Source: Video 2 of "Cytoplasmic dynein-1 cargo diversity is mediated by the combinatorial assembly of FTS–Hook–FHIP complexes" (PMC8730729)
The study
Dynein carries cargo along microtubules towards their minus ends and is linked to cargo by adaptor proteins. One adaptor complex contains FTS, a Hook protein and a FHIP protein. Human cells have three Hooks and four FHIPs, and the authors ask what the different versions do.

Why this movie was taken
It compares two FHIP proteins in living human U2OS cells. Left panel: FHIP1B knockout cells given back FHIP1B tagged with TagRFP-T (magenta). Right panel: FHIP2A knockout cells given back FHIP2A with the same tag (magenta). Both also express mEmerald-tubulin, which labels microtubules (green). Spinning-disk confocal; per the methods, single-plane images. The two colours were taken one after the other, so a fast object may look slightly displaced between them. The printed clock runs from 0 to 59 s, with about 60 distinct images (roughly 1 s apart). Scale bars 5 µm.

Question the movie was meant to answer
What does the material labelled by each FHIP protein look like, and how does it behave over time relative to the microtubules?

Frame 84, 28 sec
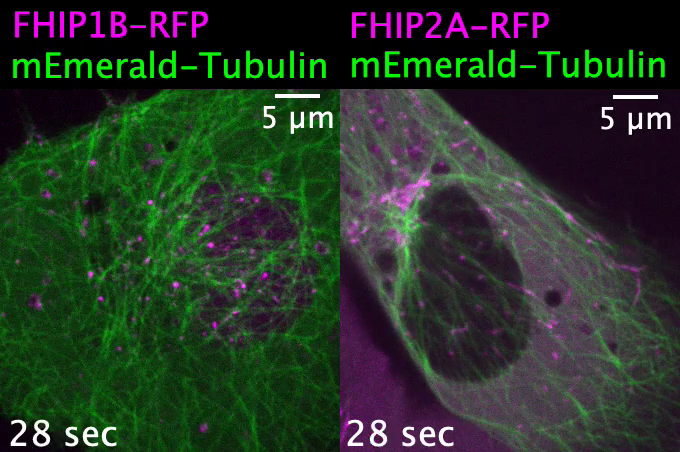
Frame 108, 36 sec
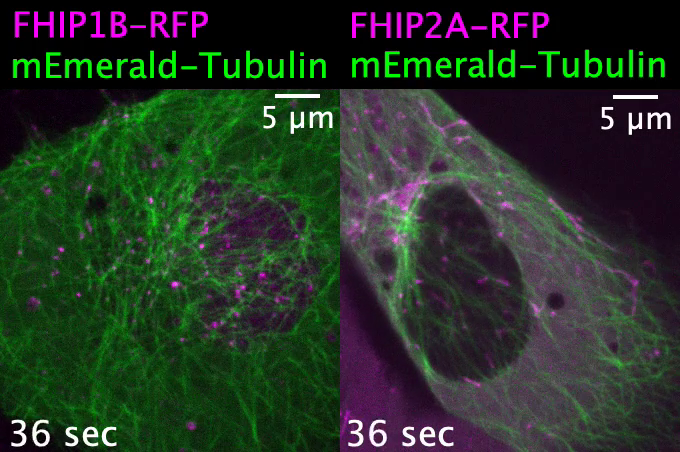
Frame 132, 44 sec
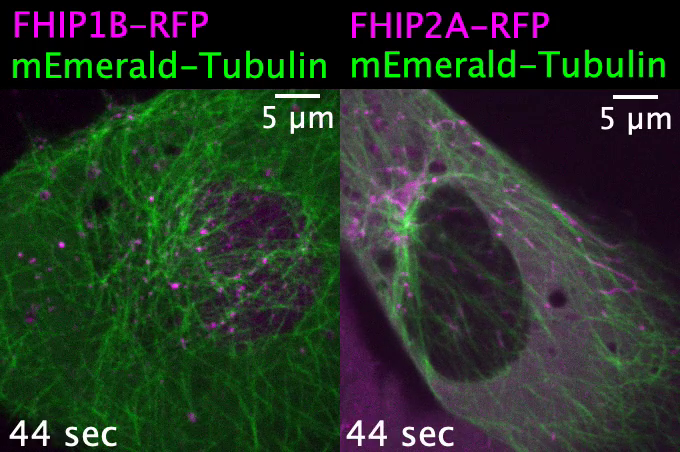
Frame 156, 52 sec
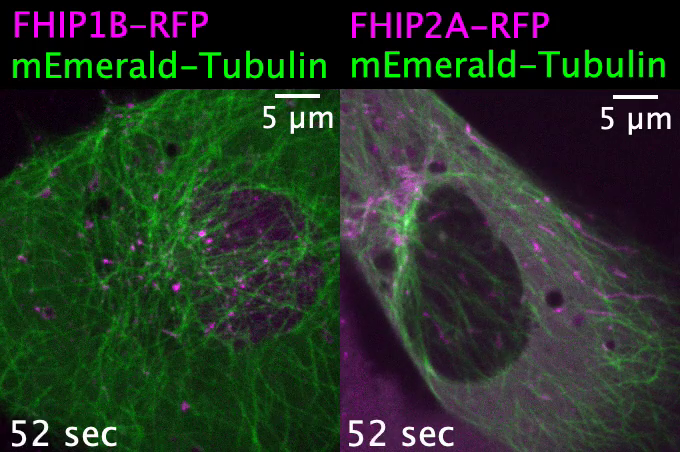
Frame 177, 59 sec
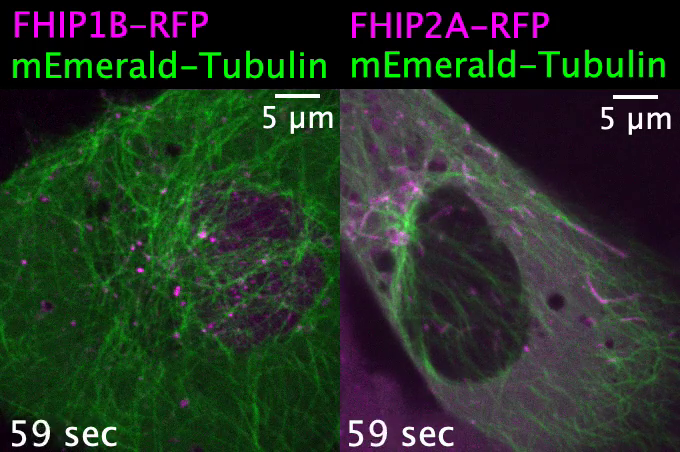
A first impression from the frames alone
A thin FHIP2A tubule arcs out of the cluster and nearly closes a loop beside the microtubule focus. Frames: from about 48 s a thin curved tubule hangs from the cluster, and by 57-59 s it follows a long arc that approaches the lower juxtanuclear FHIP2A patch, outlining a rounded area a few micrometres wide. The notes mention only short curved tubules here. Inference: the tubule may bridge two FHIP2A compartments or be bent around an unlabelled organelle. It does not follow the straight radial microtubules, so curved Golgi-associated tracks or an ER scaffold are possible.

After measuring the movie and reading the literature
Tubule bends partly around a dark round area
In one cell a thin FHIP2A-marked membrane tubule bends part-way around a dark round area and lies along a curved line in the microtubule channel; what sets the bend, and what the dark area is, were not tested.

FHIP2A links dynein to tubes of membrane that travel between the endoplasmic reticulum and the Golgi. The first reader saw such a tube arc from the FHIP2A cluster and nearly close a loop beside the microtubule focus, and thought that it did not follow the straight radial microtubules.

What was not tested comes first. This cell has no Rab1A, Golgi, ER or organelle marker, and only one plane was imaged. What the dark area is, what sets the bend and whether the pieces are joined remain unknown.

The arc is real: in the last image a smooth line 3.2 µm long stands 41 grey levels above its surroundings, against a scatter of about 6. It is not new at 48 s, since a tubule already hangs there at 43 s. Nor is it one proven loop. The lower side appears at about 57 s beside separate puncta and extends roughly 1 µm in 2 s. Signal between the two sides falls to background at frame 175, and about half a micrometre still separates tip from patch when the movie ends. At frame 178 the two sides do nearly touch, so a bridge is not ruled out.

The microtubule claim needs narrowing. The arc leaves the straight bundle, but a curved line in the tubulin channel lies on it in 4 of 4 late images, two to three times stronger than median colour leak predicts. This is one arc in one cell, on a path drawn by hand; chance placements match in 1-3% of cases. The line is not shown to come first: the earlier tubule lay only 0.1-0.2 µm from it and the two shifted together. A tubule guided by the microtubule, or both pushed around a body, fit equally well on timing. A dark round area of 0.8-1 µm radius lies inside the bend in 8 of 8 frames tested, but other dark areas nearby carry no arc.

Near-closed tubules appear in 2 of 9 other labelled cells, one of them with GTP-locked Rab1A, and hooked ones in a third. Six showed none in the few frames viewed. Tubulin is absent in all nine, so the microtubule match cannot be repeated. Figure 6-figure supplement 2 prints a horseshoe-shaped FHIP2A tubule without comment. Figure 4, the figure of this experiment, shows gentle curves. Figure 6-figure supplement 1 and Figure 7-figure supplement 1 were not opened.

A published review already describes long Rab1 tubules moving on microtubules, with sliding swellings and a meshwork around the centrosome. The plain reading is an ordinary pre-Golgi tubule on a curved track, with a second passing below. Only the shape in this one cell is new.

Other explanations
1. Tubule bent by adhering to or wrapping the dark body, microtubule not the cause (about 20%). For: body always inside; C-shapes of similar radius in 2 of 9 other cells. Against: a curved green line lies on the arc; but a microtubule could itself be pushed around the body, so this is not excluded.
2. One continuous tubule bridging two FHIP2A compartments (about 12%). For: the two sides nearly meet at frame 178 (contrast 17-20, above noise) and the tip points to the patch. Against: background-level break at frame 175, lower side absent until 172, 0.4-0.6 µm opening at the end. Continuity out of plane is untested.
3. ER scaffold (about 3%). No ER label; untested.
4. Chance alignment of pieces, or a colour artefact (about 5%). Against: 3 µm smooth line in red and blue over several images; leak of red into green is 17% and of green into red 14-23% by median, too little for either. Only medians were measured, so a local larger leak is not fully excluded.

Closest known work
Nearest: PMC6182704 (opened, passages; review of the intermediate compartment): long dynamic Rab1 tubules that grow from vacuoles, pinch off, move both ways along microtubules, swellings ('boluses') sliding on them, and a Rab1 tubular meshwork around the centrosome. Same: kind of tubule, place and, perhaps, the bright swelling seen here at frames 163-169. Left as new: only the shape, a tubule part-way round a dark area with a curved tubulin line, in 1 cell. 
PMC8730729 (source, opened): same protein; prints a horseshoe-shaped FHIP2A tubule without comment. 
PMC8750537 (opened, passages): Rab1/GM130 tubules in HeLa, over 95% under 2.6 µm in controls, longer around the centrosome after Arp2/3 inhibition; no loops in the passages read. 
PMC4834429 (found, not opened).

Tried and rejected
Repeated or spliced images: rejected. Red leak as the source of the arc's green line: disfavoured by strength, green about 0.45-1.2 of red against 0.17 median leak at frames 151-178; not rejected for the lower side. My earlier argument that the green line was there before the tubule: withdrawn, because the earlier tubule lay 0.1-0.2 µm away and both moved. Single continuous closed loop: not supported. Angular scan for loop closure: uninformative because bright patches fill other angles; in Videos 11 and 12 it used hand-set centres. Searches for looped or wrapping Rab1 tubules found nothing closer, limited to open titles and abstracts.

